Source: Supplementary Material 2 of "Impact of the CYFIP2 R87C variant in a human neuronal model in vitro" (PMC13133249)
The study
The authors edit human pluripotent stem cells to carry or correct the R87C variant of CYFIP2, a protein of the actin-regulating WAVE complex, turn them into neural progenitor cells, neurons and cortical organoids, and compare them with wild type.

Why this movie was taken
It belongs to a cell tracking assay on neural progenitor cells made from H9 human embryonic stem cells, either wild type or R87C/R87C, with or without the ROCK inhibitor Y-27632 as a control. The file does not say which condition is shown; from the file order it may be untreated wild type, but this is unsure. Cells were plated in glass-bottom 96-well plates and imaged at about 50% confluency, 20X objective. The image is label-free digital phase contrast: cells appear bright on black, with no fluorescent marker. The seams suggest four adjoining fields stitched 2 by 2. One image every 2.5 min for 1 h (25 timepoints). No clock or scale bar is printed.

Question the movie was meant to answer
How, and how far, do the progenitor cells move and change shape over one hour, for comparison between genotypes and treatments?

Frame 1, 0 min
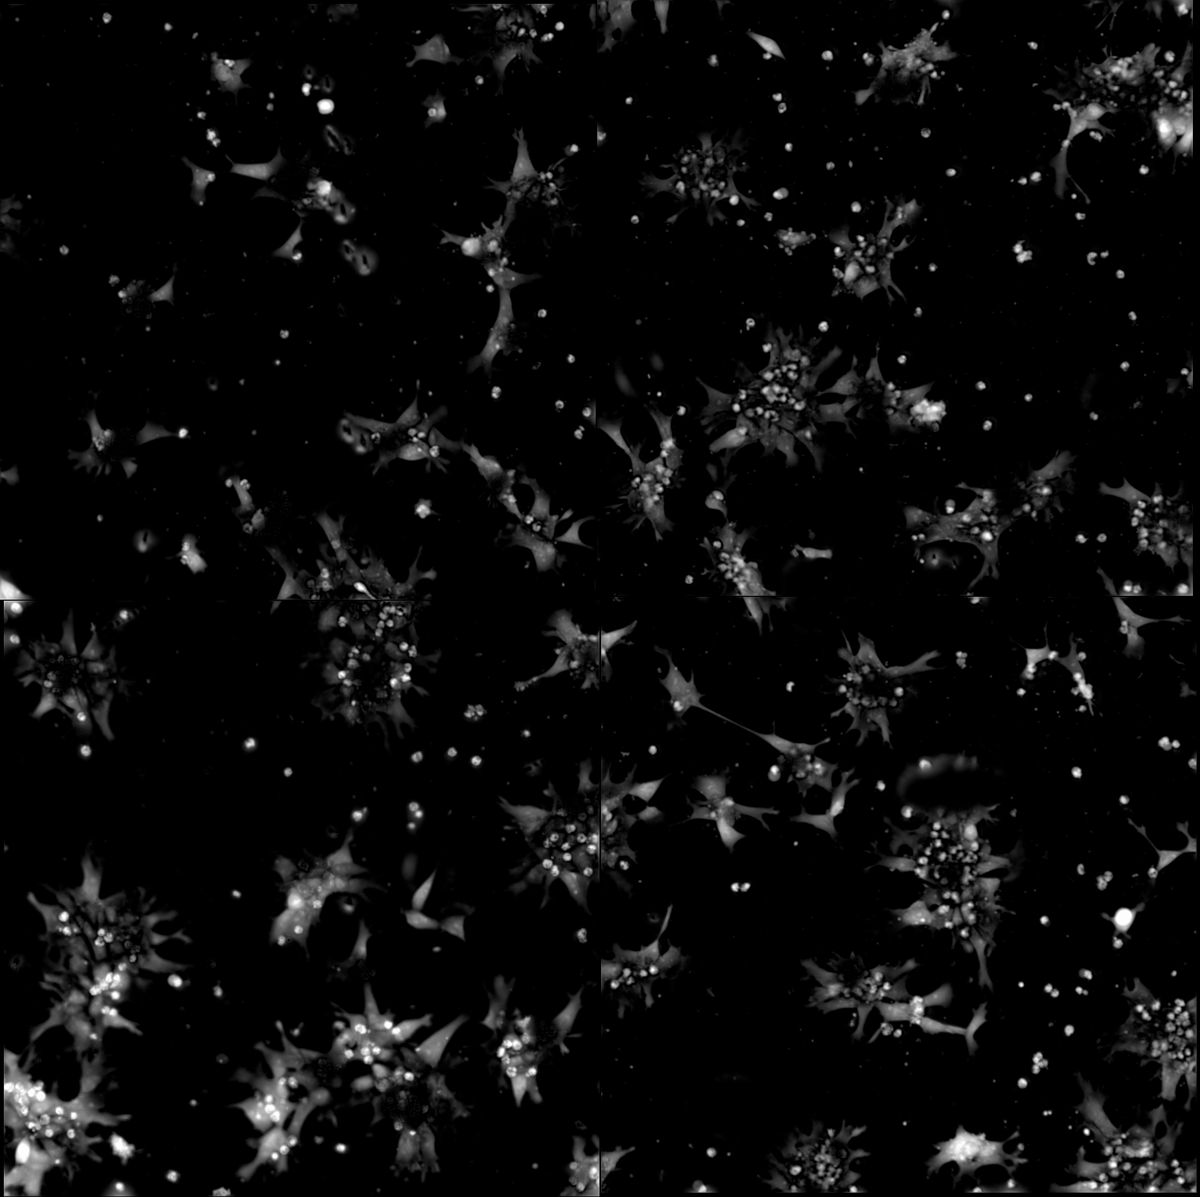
These are human neural progenitor cells, which hold to one another through cell-cell adhesions and crawl by remodelling actin. From work in other cells, Rac1 binds the CYFIP subunit of the WAVE complex and releases WAVE to activate Arp2/3, whose branched actin pushes out lamellipodia, while ROCK drives myosin II contraction that pulls the rear in and limits protrusion. The R87C change in CYFIP2 could shift that balance, and Y-27632 tests the contractile side; which condition is filmed here is not known.

At the start, the progenitors have attached and mostly gathered into islands separated by bare substrate. The rim cells of each island spread outward as flat, tapered or fan-shaped protrusions, so each island looks star-shaped and its edge cells are probably pulling in opposing directions. Small round cells, bright because phase signal rises with thickness, crowd the island centres and lie scattered between them; they could be poorly attached, dying or, in a few cases, dividing, and one frame cannot tell. A few progenitors sit alone or in short chains, and are freer to migrate. In the close-up, a long, straight, thin process joins a spread cell to a neighbouring group, suggesting tension along it, perhaps left as the two moved apart.

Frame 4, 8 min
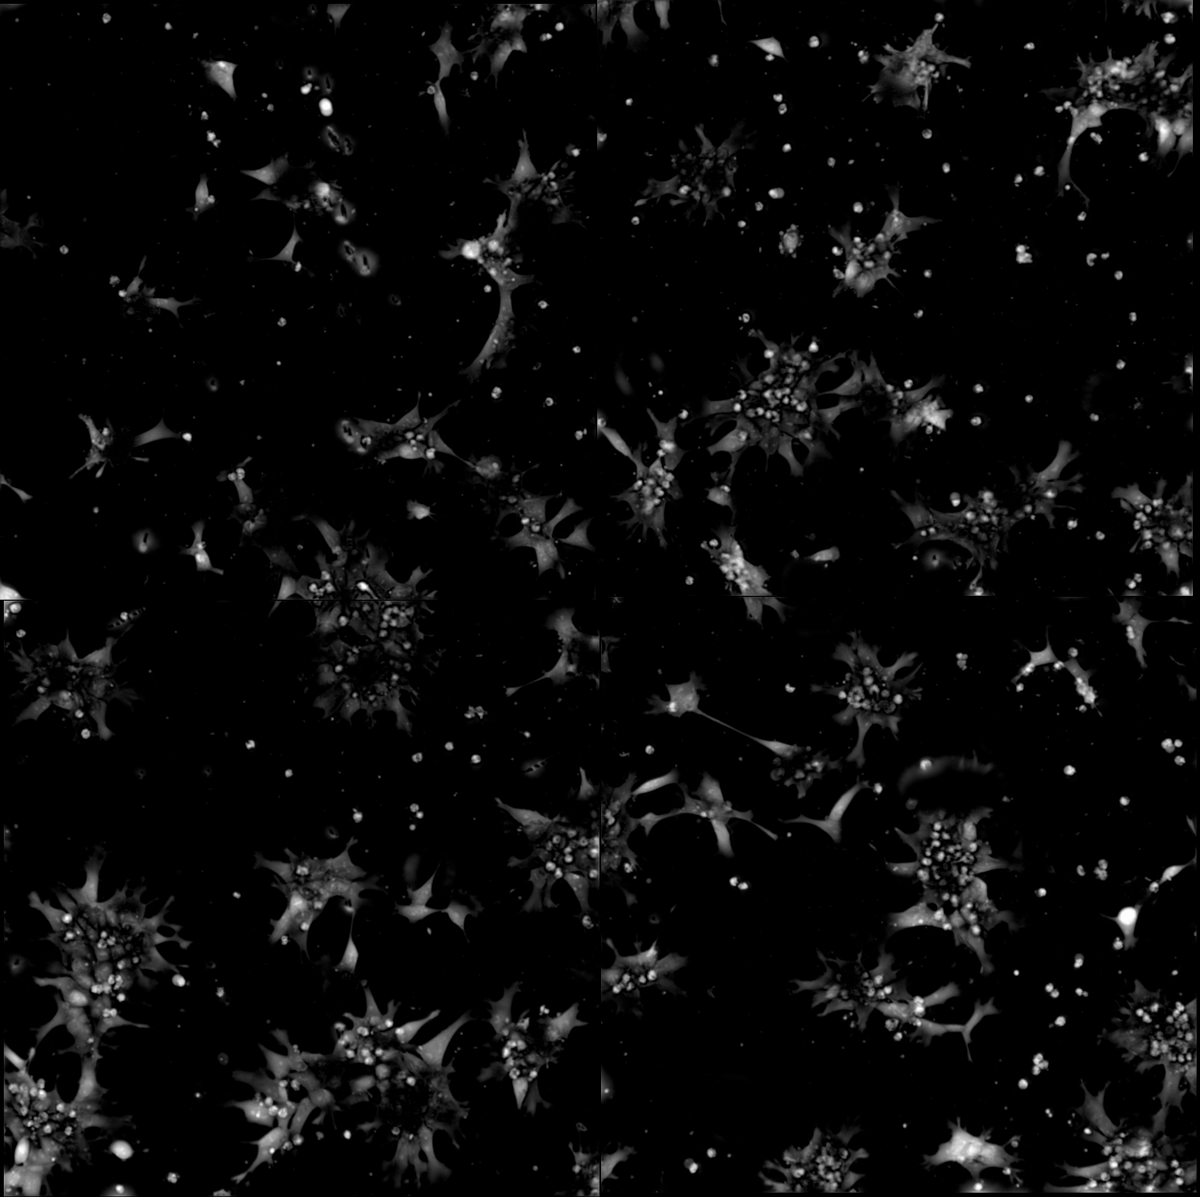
The progenitors are reshaping their edges within minutes while most islands keep their positions, a pace that fits actin and adhesion turnover. A small four-armed cluster and a rim cell of the neighbouring island reach toward each other and join by 5 min, and two separate cells become joined by an elongated process by 8 min.

One contact goes the other way. A lone cell tied by a thread to the wedge-shaped arm of a small group at 0 and 2 min has lost the thread by 5 min and is a compact round body; by 8 min it is spreading again. Collapse at release suggests that the thread carried tension, and the quick recovery shows that rounding need not mean death.

Below one island, a triangular cell is linked to the rim by a neck that thins to a thread while its body gathers at the far end. Probably the cell pulls in its cytoplasm while adhesion holds the contact. The long process noted earlier survives although its cell has withdrawn a tapered protrusion and become more polygonal.

Most scattered round cells barely move, so they are probably poorly spread or dying. The early dimming of thick cells affects only one of the four stitched fields, so it is a focus or intensity shift rather than flattening.

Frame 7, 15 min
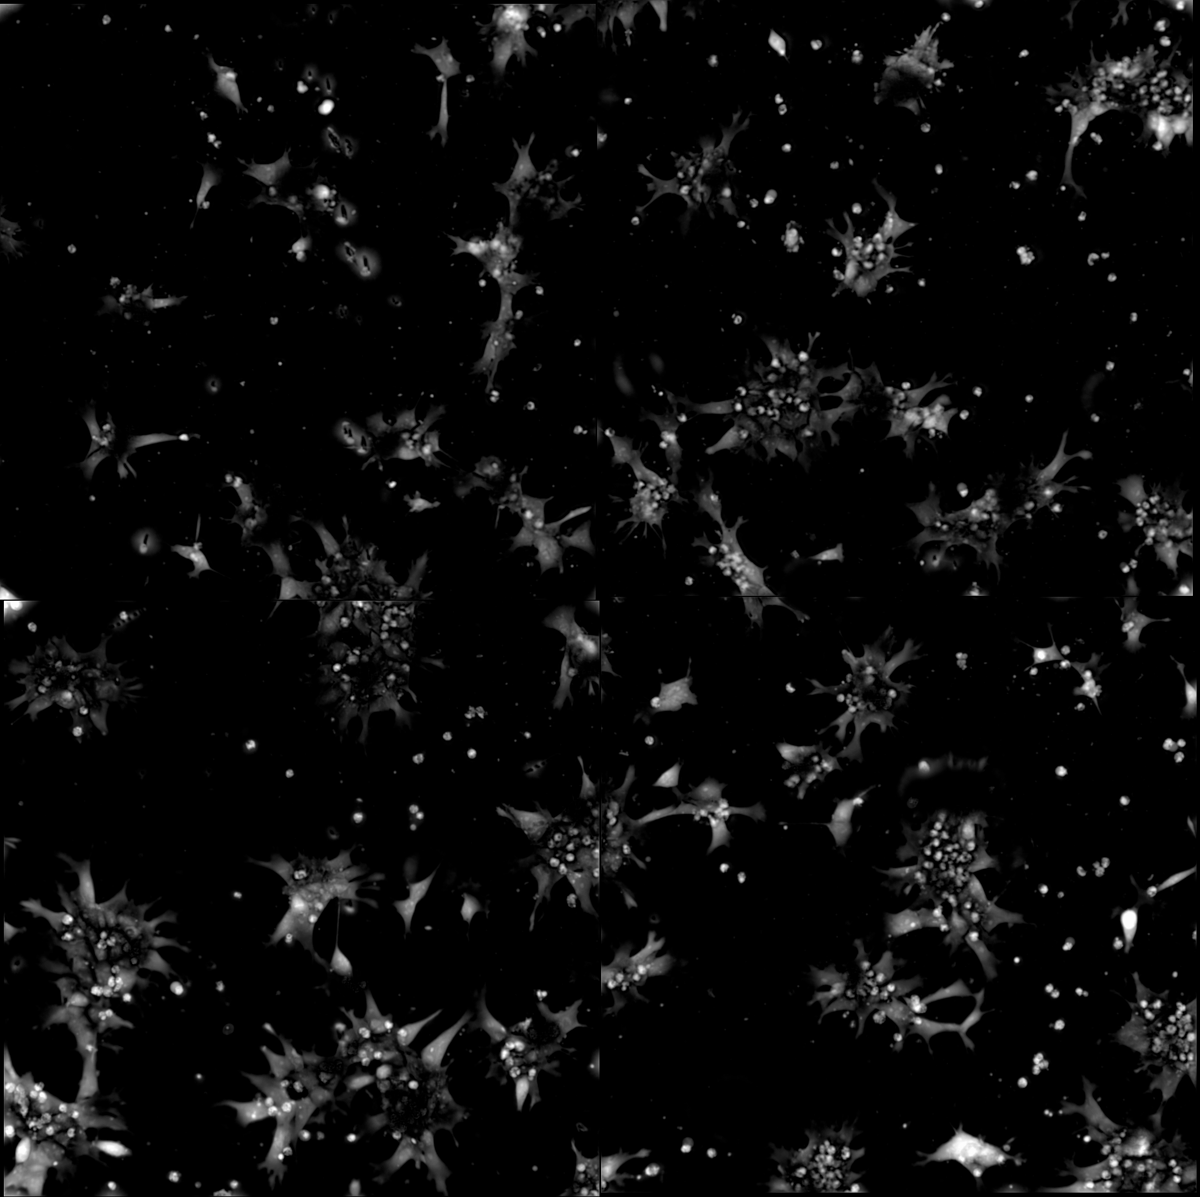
The progenitors are giving up several long contacts, and they do so abruptly after minutes of holding on. The straight process between the polygonal cell and the small group lasts to 12 min, then is gone one frame later. The polygonal cell becomes compact, and the group's tapered tip becomes a short, broad, ruffled edge. Elsewhere, a thread between two small clusters breaks in the same step. Shortening at both ends supports the earlier idea of tension, probably from myosin II, but 2.5 min sampling cannot show whether a thread snapped or let go at one end.

Near the four-armed cluster, a crescent-shaped neighbour also draws an arm down to a thread, but this one ends free on the substrate in a small swollen tip. Thinning therefore needs no partner cell, only a tip that still adheres while the body withdraws. The thread beneath the other island still holds.

Protrusion continues alongside this withdrawal: one elongated cluster stretches arms from both ends, a forked arm at an island's rim curls round, nearly enclosing bare substrate, and another island's arm touches the small group by 10 min. Most islands still stay in place.

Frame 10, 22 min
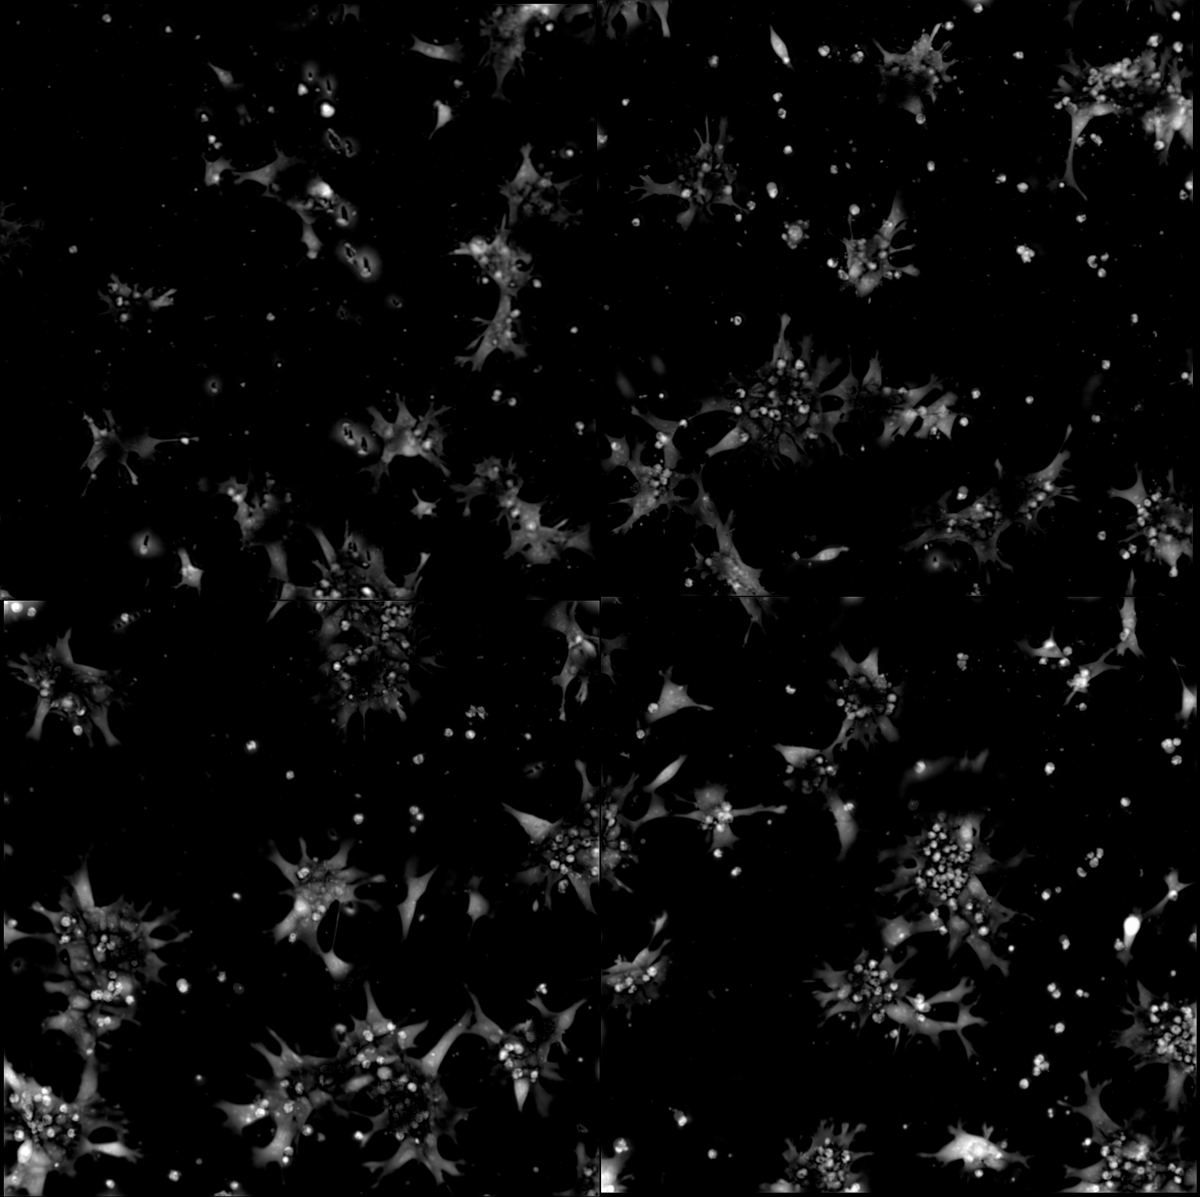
The progenitors are making new contacts while others break, so islands gain and lose members within minutes. A lone crescent-shaped cell first pulls in its curled end, then by 20 min sends a process to the small cluster beside it and keeps that contact. The same cluster's earlier touch with the larger island strengthens into a bridge as the island's arm fills in. A three-armed cluster and the group below it also meet at 20 min, through a flat cell lying between them. Adhesion molecules such as N-cadherin, known from neural progenitors elsewhere, probably stabilise such meetings, but this movie cannot show them.

Elsewhere, the two cells that joined by 8 min stay connected by a thinning neck to 20 min and are apart by 22 min, both drawn away from the gap. Their contact lasted only about 12 min, and its end repeats the earlier hold-then-release pattern.

Below its island, the threaded cell has not detached; it also meets a rim arm, leaving bare substrate between arm and thread. The four-armed cluster lengthens its outer arm while shortening another, and its link to the large island narrows. Most islands stay in place, so contact remodelling still outpaces their net movement.

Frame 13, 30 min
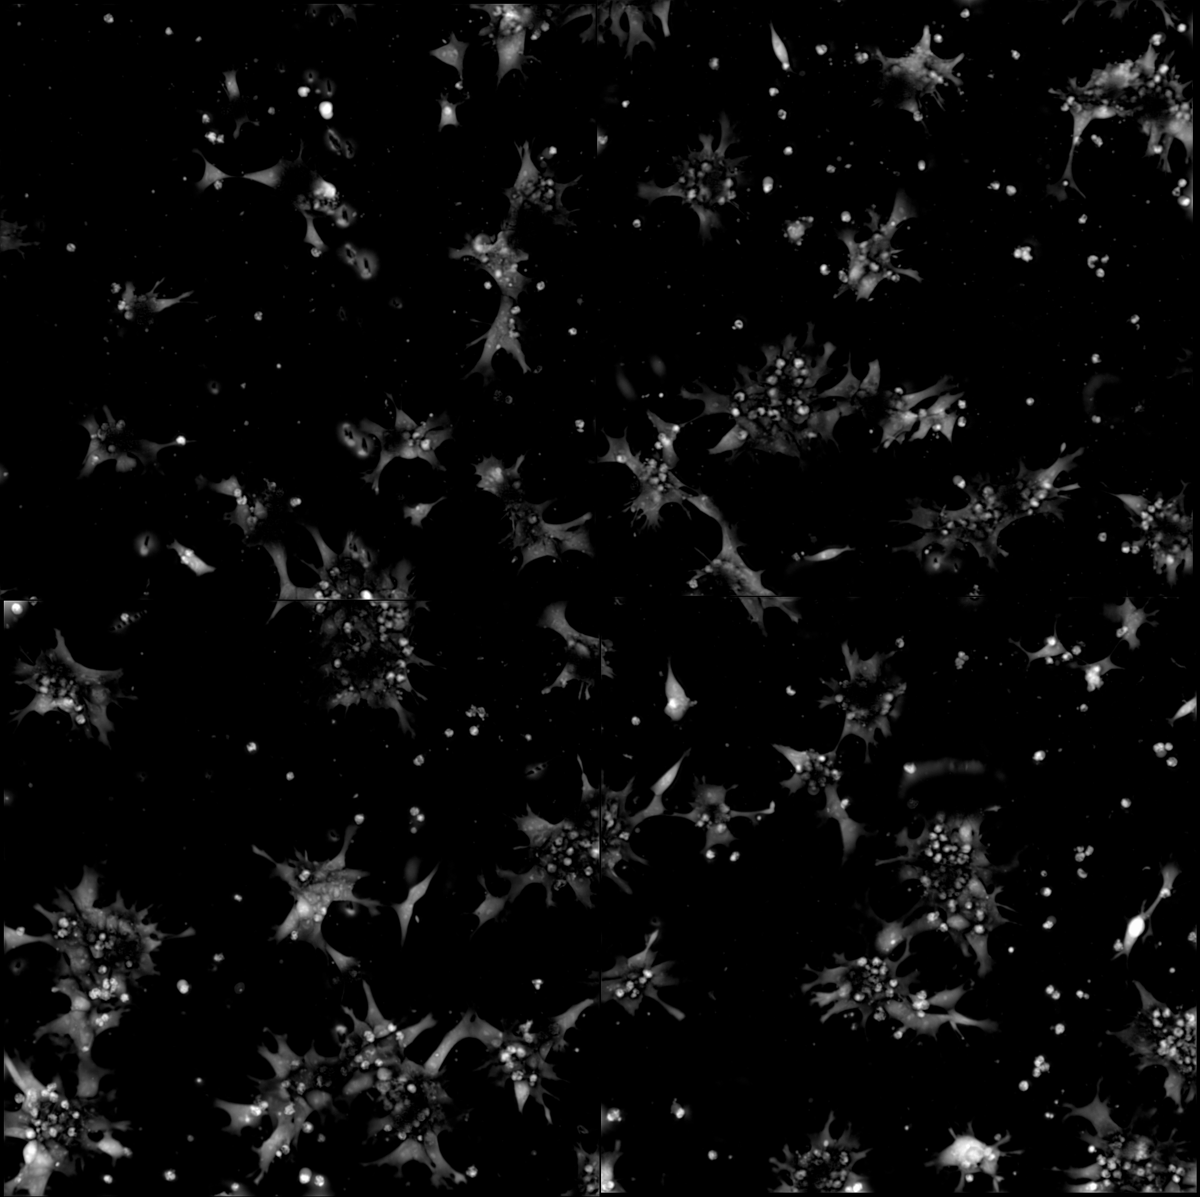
The progenitors are switching contacts, and one lone cell starts to draw itself in. This triangular cell near the four-armed cluster, the former polygonal cell, withdraws its side arm step by step until by 30 min it is a teardrop with a thick, compact body and one tapered end. Its body has barely moved, so either the taper will lead or it is a trailing tail; contraction, probably by myosin II, fits the compaction.

The four-armed cluster's link to the large island is now a thin, curved thread, yet it holds throughout, so thinning does not by itself mean that release is near. Its outer arm narrows and bends at the tip. The large island retracts a broad triangular rim protrusion but gains a tapered connection with a previously separate cell beyond its lower edge. Losing and gaining contacts on one rim suggests local control of protrusion.

The threaded cell lets go of its upper contact by 25 min, leaving a short beaded stub that is gone by 28 min, and stays attached through the rim arm. The lone cell that lost its thread at the start rejoins its old neighbour by 25 min, and the new neck is again a thread by 30 min. Most islands stay in place.

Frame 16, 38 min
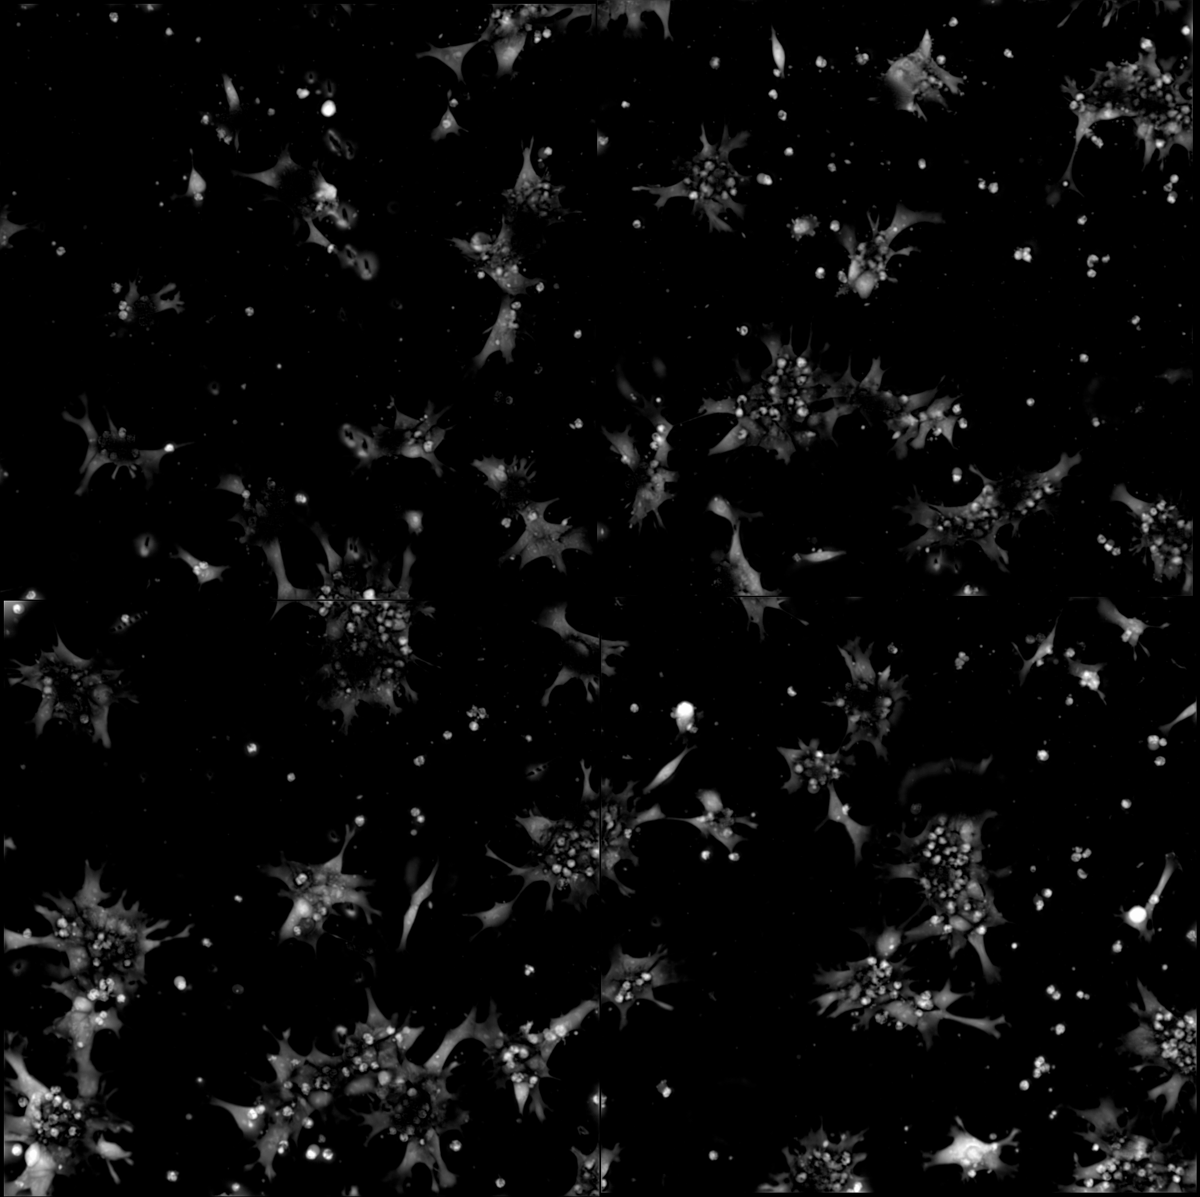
Two progenitors round up while their neighbours keep crawling. The lone teardrop cell withdraws its taper by 32 min, stays blunt and oblong, then becomes a bright, nearly spherical body by 38 min with only a small ragged foot, its spread area roughly halved since 22 min; neither end led. A second cell, at the far side of the field, compact at the start and spindle-shaped by 30 min, gathers its body into a bright ball again by 32 min but keeps a long process. Higher cortical actomyosin tension with reduced adhesion would explain both. In other cells this accompanies entry into mitosis, sometimes with a process retained, but without visible chromosomes or division, detachment or early death remains possible.

The four-armed cluster shortens its outer arm by 32 min, while its thread to the large island holds. Elsewhere, the long bridge between the three-armed cluster and the group below it holds to 32 min and is gone by 35 min, leaving a thickened, recoiled tip, again consistent with tension. The lone cell's renewed neck to its old neighbour also gives way, by 35 min.

